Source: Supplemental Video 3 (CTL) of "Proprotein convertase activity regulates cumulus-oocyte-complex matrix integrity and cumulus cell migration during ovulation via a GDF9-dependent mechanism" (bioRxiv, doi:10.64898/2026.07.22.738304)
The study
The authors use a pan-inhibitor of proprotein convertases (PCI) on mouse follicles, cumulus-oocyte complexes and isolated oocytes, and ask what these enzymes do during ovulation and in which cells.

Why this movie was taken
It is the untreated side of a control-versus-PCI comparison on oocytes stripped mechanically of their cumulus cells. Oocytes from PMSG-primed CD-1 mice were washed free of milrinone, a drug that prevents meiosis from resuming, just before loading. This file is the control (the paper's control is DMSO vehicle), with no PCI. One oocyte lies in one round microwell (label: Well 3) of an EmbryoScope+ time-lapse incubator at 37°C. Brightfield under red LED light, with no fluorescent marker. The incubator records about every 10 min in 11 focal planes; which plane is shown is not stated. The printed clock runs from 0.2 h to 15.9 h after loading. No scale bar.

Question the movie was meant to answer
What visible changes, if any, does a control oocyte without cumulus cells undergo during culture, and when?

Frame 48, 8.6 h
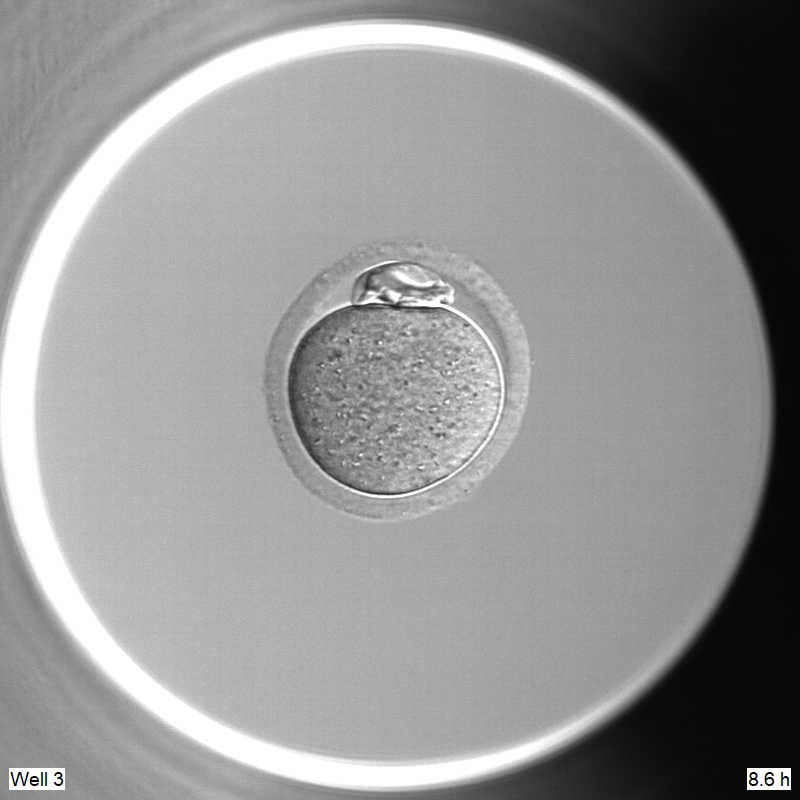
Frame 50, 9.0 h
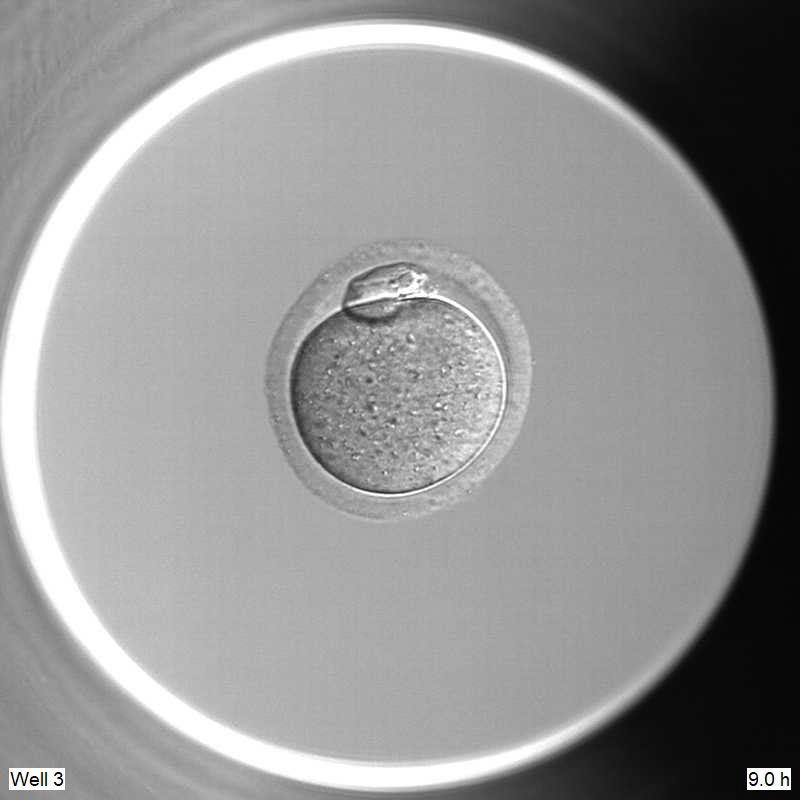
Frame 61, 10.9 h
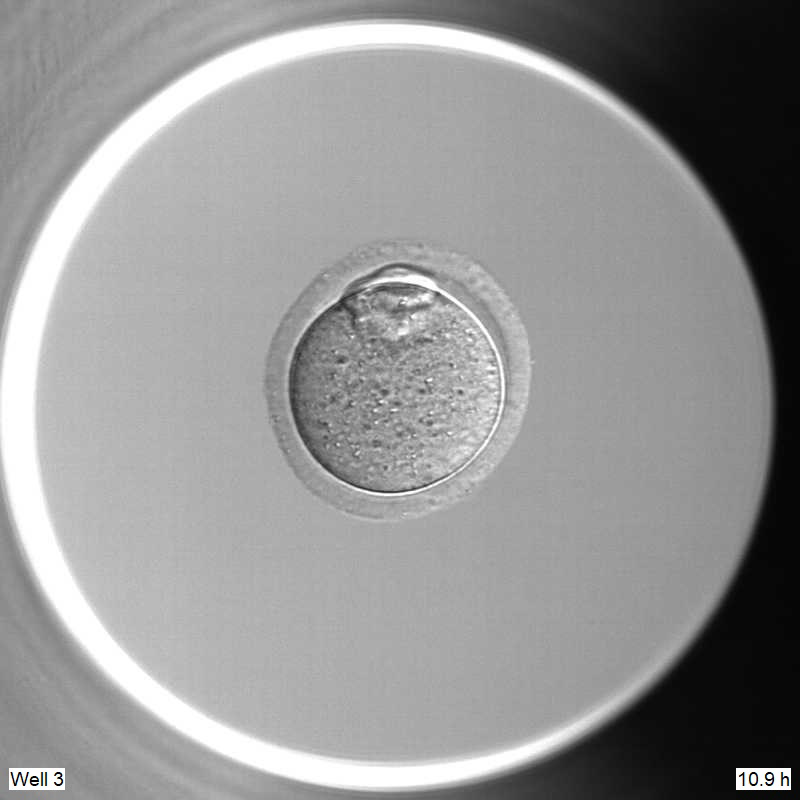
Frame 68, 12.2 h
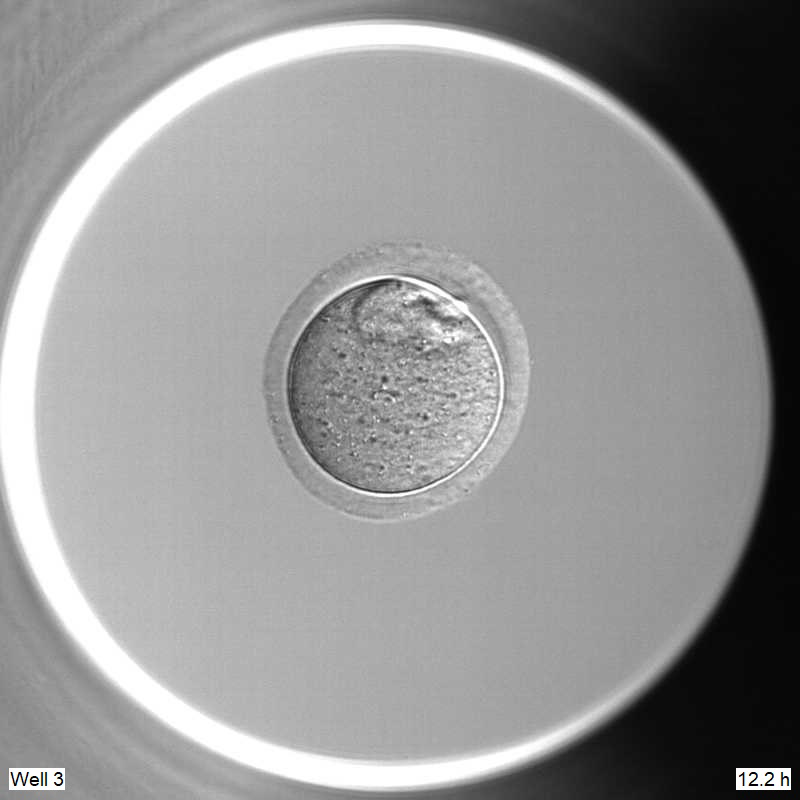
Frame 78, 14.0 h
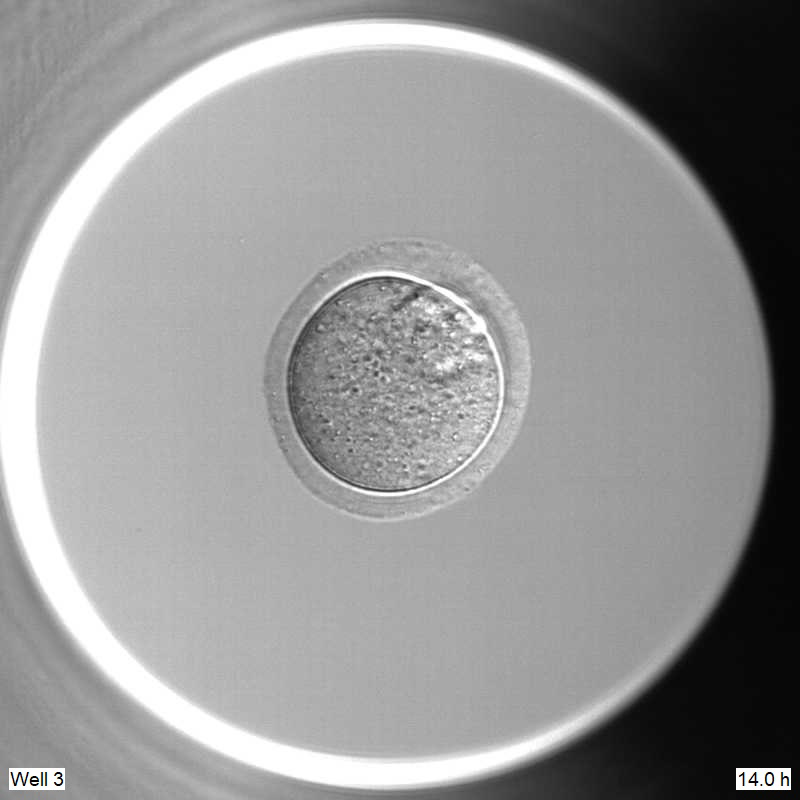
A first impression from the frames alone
The polar body slides one way around the oocyte, then reverses. Seen: between about 8.6 and 9.5 h the polar body's profile shifts one way around the oocyte (anticlockwise as viewed) and overlaps its edge. From about 10.1–10.4 h the profile, then the creased patch over the oocyte, moves the opposite way through 15.9 h, past its starting sector. Zona marks stay put, and the notes found little in-plane turning of the granules. Inference: the reversal argues against one steady push or settling. Possible drivers are oocyte rounding, the uneven width of the perivitelline space, or cortical flow that changes as the second spindle and actin cap form. Its late position adjoins a sector where the zona leaves extra room. If general, the polar body is a poor landmark for the spindle.

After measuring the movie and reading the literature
Polar body drifts left, then right, inside zona
In one untreated mouse egg (1 of the 2 bare eggs filmed) the new polar body shifted about 20 degrees one way and then about 40 degrees back past its start, while granules in the focal plane turned only a few degrees; what moved it was not tested.

Limits first: the reversal is seen in 1 of 2 denuded oocytes, its cause is untested, and rolling out of the focal plane cannot be ruled out.

When a mouse oocyte finishes meiosis I it pinches off a first polar body, which then lies between egg and zona. In this control movie it does not stay where it was made.

What is seen. After extrusion at about 7.8 h it sits at the top. From 8.6 to about 9.7 h both ends shift anticlockwise by about 20 degrees; after about 10 h it comes back, and its right end finishes near 40 degrees, beyond its start near 62. An automated, rather noisy edge-energy track turns at the same point. The well does not drift. Zona marks hold still where they can be matched well; late matches are weak.

Does the whole egg turn? Granules in the lower half rotate about 1 degree in the first leg and about 5 in the return, against about 20 and 37 for the polar body, and known rotations added to the same frames were nearly fully recovered. An in-plane turn of that size is therefore unlikely. Three results weaken this. Granules match poorly before 9.7 h. The same granules turned about 9.5 degrees before any polar body existed. They also drift upward by about 19 px, more than the egg's centre moves. Internal flow or partial rolling could explain that drift.

Why does it move? The egg's outline changes after division. Its edge advances on the side the polar body leaves, first at upper right, then at upper left, and pulls back a little at right. A soft body displaced as the gap is redistributed is the simplest account, at about even odds. But a polar body pressing on the egg would dent the same edge, so the evidence is partly circular, and the gap was not measured in the second oocyte. Cortical flow or actin cap forces remain open.

Does it repeat? In the PCI-treated oocyte the polar body moves to the right after extrusion and stays on that side. Displacement is thus seen in 2 of 2, reversal in 1 of 2. The remaining opened movies cannot test it.

The paper scores timing and maturation only; Supplemental Fig 3D and Fig 1L show polar bodies away from or beside the spindle in fixed eggs without comment. That the polar body is an imperfect guide to the spindle is already known in human eggs, and no spindle is visible here to test it. Only the live back-and-forth path may be unprinted, within a limited search. Low interest.

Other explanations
1. Whole oocyte rolling with the PB attached (about 20%). Against: in-plane granule rotation of about 1 and 5 deg versus about 20 and 37 deg for the PB, with synthetic rotations recovered. For: out-of-plane roll cannot be tested in one plane; leg 1 is poorly matched (0.33-0.42); granules drift up about 19 px unexplained; granules may not turn with the cortex.
2. Cortical or cytoplasmic flow, or the forming second spindle and actin cap, carrying the PB or its stalk (about 15%). For: flow near the MII spindle is established knowledge, and the upward granule drift would fit internal flow. Against: no marker, and no in-plane turning of matching size.
3. Shape change of a stationary PB (about 10%). Against: both ends move together in leg 1 and the right end finishes about 20 deg beyond its start. Flattening does contribute.
4. Settling or focus change (about 5%). Overlap with the oocyte face suggests a vertical component; alone it gives no in-plane reversal.
5. Stage drift: excluded. Zona rotation of the size needed: not seen, though weakly matched in late frames.

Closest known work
Nearest opened: PMC11645447 (passages), human MII oocytes in which the spindle lies at varying angles from the PB, with age and denudation named as factors. It cites Hardarson 2000 (spindle cannot be predicted from the first PB) and Taylor 2008 (denuding and PB position in in-vitro matured oocytes); I saw both only as references. Same: the PB is an imperfect guide to the spindle. Different: human and static. Left as possibly new: only the live back-and-forth path in a mouse oocyte not touched after loading, in 1 of 2.
PMC7760350 (passages): ascidian PB1 stays tethered through the midbody remnant; opposite case.
PMC9562117, PMC11099657 (passages): same kind of mouse culture; timing and areas, no PB path in the passages read.
PMC8448345 (abstract only): MII spindle rotation, not PB1 displacement.

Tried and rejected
First polar unwrap used a wrong centre and its zona-rotation control failed (+5 read as +9); redone in a check, where no synthetic control was rerun. Granule flow of a check used a centre about 40 px low and whole-pixel matching; a check (whole-pixel, total -7 deg) was refined in a check. Circle fit of a check started from a wrong centre and is not used. Lag-10 granule matching is uninformative: 0.24-0.37 before and after extrusion. The PCI centroid is too noisy in y to test reversal numerically, so the PCI result rests on the frames. IVF and GDF9 movies could not serve as repeats. Not run: 3D tracking, and the gap measurement in the PCI movie.

